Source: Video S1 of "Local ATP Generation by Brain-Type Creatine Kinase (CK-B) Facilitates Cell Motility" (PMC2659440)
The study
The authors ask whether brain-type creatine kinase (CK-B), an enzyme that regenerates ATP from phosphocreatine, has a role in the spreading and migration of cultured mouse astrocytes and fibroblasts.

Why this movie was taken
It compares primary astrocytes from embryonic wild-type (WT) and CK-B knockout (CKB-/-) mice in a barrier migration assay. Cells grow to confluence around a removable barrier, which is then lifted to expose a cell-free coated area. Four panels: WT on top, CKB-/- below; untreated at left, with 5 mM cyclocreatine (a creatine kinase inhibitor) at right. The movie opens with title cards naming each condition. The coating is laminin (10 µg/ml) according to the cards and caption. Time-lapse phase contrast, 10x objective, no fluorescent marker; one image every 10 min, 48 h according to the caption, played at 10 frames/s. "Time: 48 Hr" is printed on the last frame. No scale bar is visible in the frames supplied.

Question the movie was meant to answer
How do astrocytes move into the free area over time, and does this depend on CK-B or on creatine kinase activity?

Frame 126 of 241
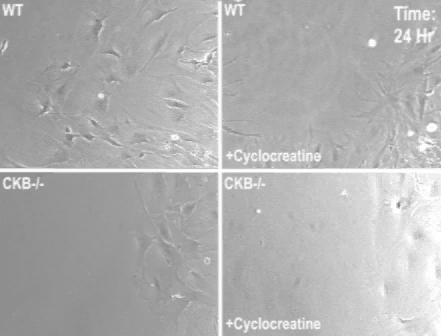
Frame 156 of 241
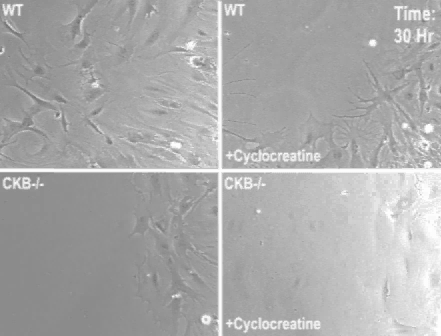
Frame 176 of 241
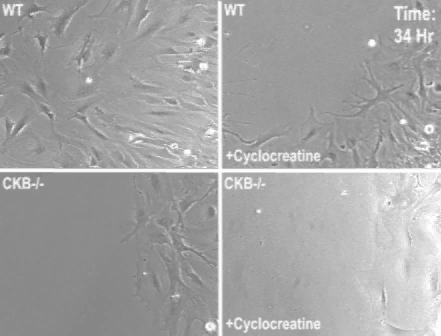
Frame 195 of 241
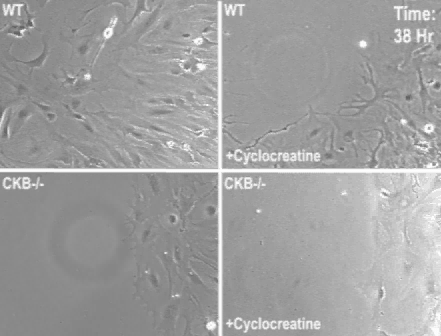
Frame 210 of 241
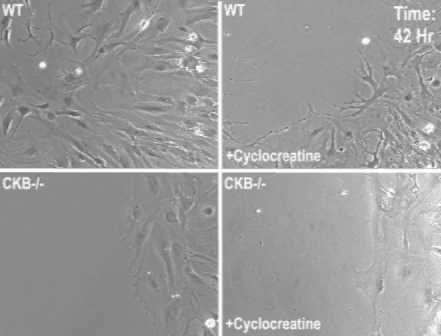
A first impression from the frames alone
The populations may differ in migration axis: WT cells align outward, knockout cells mostly along the border. Seen: from about 24 h, untreated WT cells behind the front form a fan of long cells pointing outward from the dense region. Many elongated untreated CKB-/- cells lie steeply along the border, especially from about 32 h to 48 h. Two treated CKB-/- border cells translocate for many hours parallel to the edge rather than across it. Known: in scratched astrocyte cultures, integrin signalling through Cdc42 and the Par complex orients the cells perpendicular to the wound. Inference: the knockout defect may lie partly in orienting or stabilising outward polarity, rather than in driving motility. The notes describe the sliding but do not compare alignment across the four panels. Caveat: some knockout edge cells were already border-parallel at 0 h, and WT is denser, so crowding or starting alignment could explain it.

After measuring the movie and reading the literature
Knockout border alignment is real; cause is untested
In one field per condition, knockout astrocytes lie along the border more than wild-type ones, but much of the contrast comes from comparing different depths behind the front and different starting borders, and only a late difference some rows behind the edge survives, with no evidence yet that the missing enzyme causes it.

What is missing comes first: one field per condition, no polarity marker, no rescue, and no untreated wild-type front in view after about frame 126. The movie cannot say whether CK-B steers cells.

The first reader's contrast is visible. Wild-type bodies point outward and untreated knockout bodies mostly along the border, from the first frames, with a gap at frames 60-90. Drift and repeated frames are excluded.

Much of it is position. Wild-type cells advance until their front leaves the field, so the late fan is what lies behind it; knockout cells advance little, so their strip is mostly front. Within 30 pixels of the front, 11 of 14 wild-type cells are border-parallel at frames 60-122, against 6 of 20 further back; earlier it was only 4 of 9. All 13 knockout edge cells, across three windows, are border-parallel, but not separably from wild type. Starting borders also differ, oblique in wild type and near vertical in the knockout.

One difference survives. Thirty to eighty pixels behind the front, knockout cells start border-parallel (8 of 11, wild type 2 of 11), match wild type at 60-122 (6 of 14, 6 of 20), then return to 18 of 23 late. Treated wild-type cells, also slow and filmed at the same time, are 6 of 15; treated knockouts are 8 of 13. Slow advance alone therefore does not explain it, and neither does acute loss of enzyme activity. Six threshold settings agree. These are linked detections in one field, so p values do not reach beyond it.

Movement gives a mixed picture. Knockout motion is slower and its mean cosine to outward is lower in every window, but the outward share of squared displacement overlaps wild type in the last. The two sliding treated-knockout cells travel 57 and about 58 pixels along the border, mostly before frame 126, on an oblique margin beside open space; one reverses.

Fibroblasts do not support the mechanism. Edge cells are border-parallel in 30 of 44 with active, uninhibited CK-B and 21 of 46 without it, the opposite lean. They also show that a border-parallel edge row is not universal: it is strong in membrane-targeted CK-B cells (13 of 15) and weak or absent in most panels. The paper reports equal directionality across fibroblast lines.

Boundary alignment of spindle cells is known, as is outward polarity in scratched astrocytes. The late knockout band is a modest lead. It needs replicate fields with axis measured by depth behind the current front, and rescue.

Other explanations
(1) Loss of CK-B reduces outward orientation, about 15%. For: late KO band (18/23), shared by KO+cCr (8/13); KO mean cosine of movement lower in all four windows. Against: no axis difference at 60-122; inhibiting the enzyme in WT does not reproduce it late (6/15); fibroblasts lean the other way (30/44 with CK-B, 21/46 without); the paper reports equal directionality across fibroblast lines; one field, started border-parallel.
(2) Field-specific arrangement or inherited starting alignment, about 20%. For: KO 8/11 at 3-60; one field; MYR-CKB edge cells also began border-parallel (5/5) and stayed so (13/15). Against: KO went to 6/14 before rising to 18/23, so it was not simply carried through.
(3) Crowding, about 10%. Detected bodies per covered area overlap (WT 5.0-8.8, KO 3.8-7.8 per 10^4 px); density and pressure outside the field are unseen.
(4) Imaging artefact: unlikely for WT and KO; a real limit for KO+cCr.

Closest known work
Nearest opened: PMC8478414 (passages): 3T3 fibroblasts, and REF cells at 24 h, align circumferentially at the boundary of circular patterns; it says all previous works on non-epithelial cells showed this. Same: spindle cells along a boundary. Differs: confined patterns, no astrocytes, no free front.
PMC5869003 (opened, passages): scratched astrocytes send protrusions perpendicular to the wound via laminin/beta1-integrin/Cdc42, and Cx30 misorients them. Same: orientation to a free edge. Differs: scratch, 8 h, markers, no CK-B.
PMC12797693 (opened, search words only): CKB in osteosarcoma wound closure; no passage on orientation returned.
PMC6180060 (abstract only): bacterial colonies orient tangentially at the boundary; analogy.
PMC2659440: the source.
Left as new: border-parallel edge cells at a barrier-release astrocyte front, and the late deeper KO band in one field.

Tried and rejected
My first submission treated the border-parallel edge row as general and cited only MYR-CKB against YFP; counting all 12 fibroblast panels did not support that, so the claim is narrowed. Slow advance as the whole explanation: rejected for the late KO band. Texture orientation at the edge: biased by the halo. Image-axis angles alone: misleading on oblique borders. Drift: rejected. Density at the front: similar. Fibroblast contours are ragged in scattered panels, so their depth bins are approximate. A check returned no output and is unused.

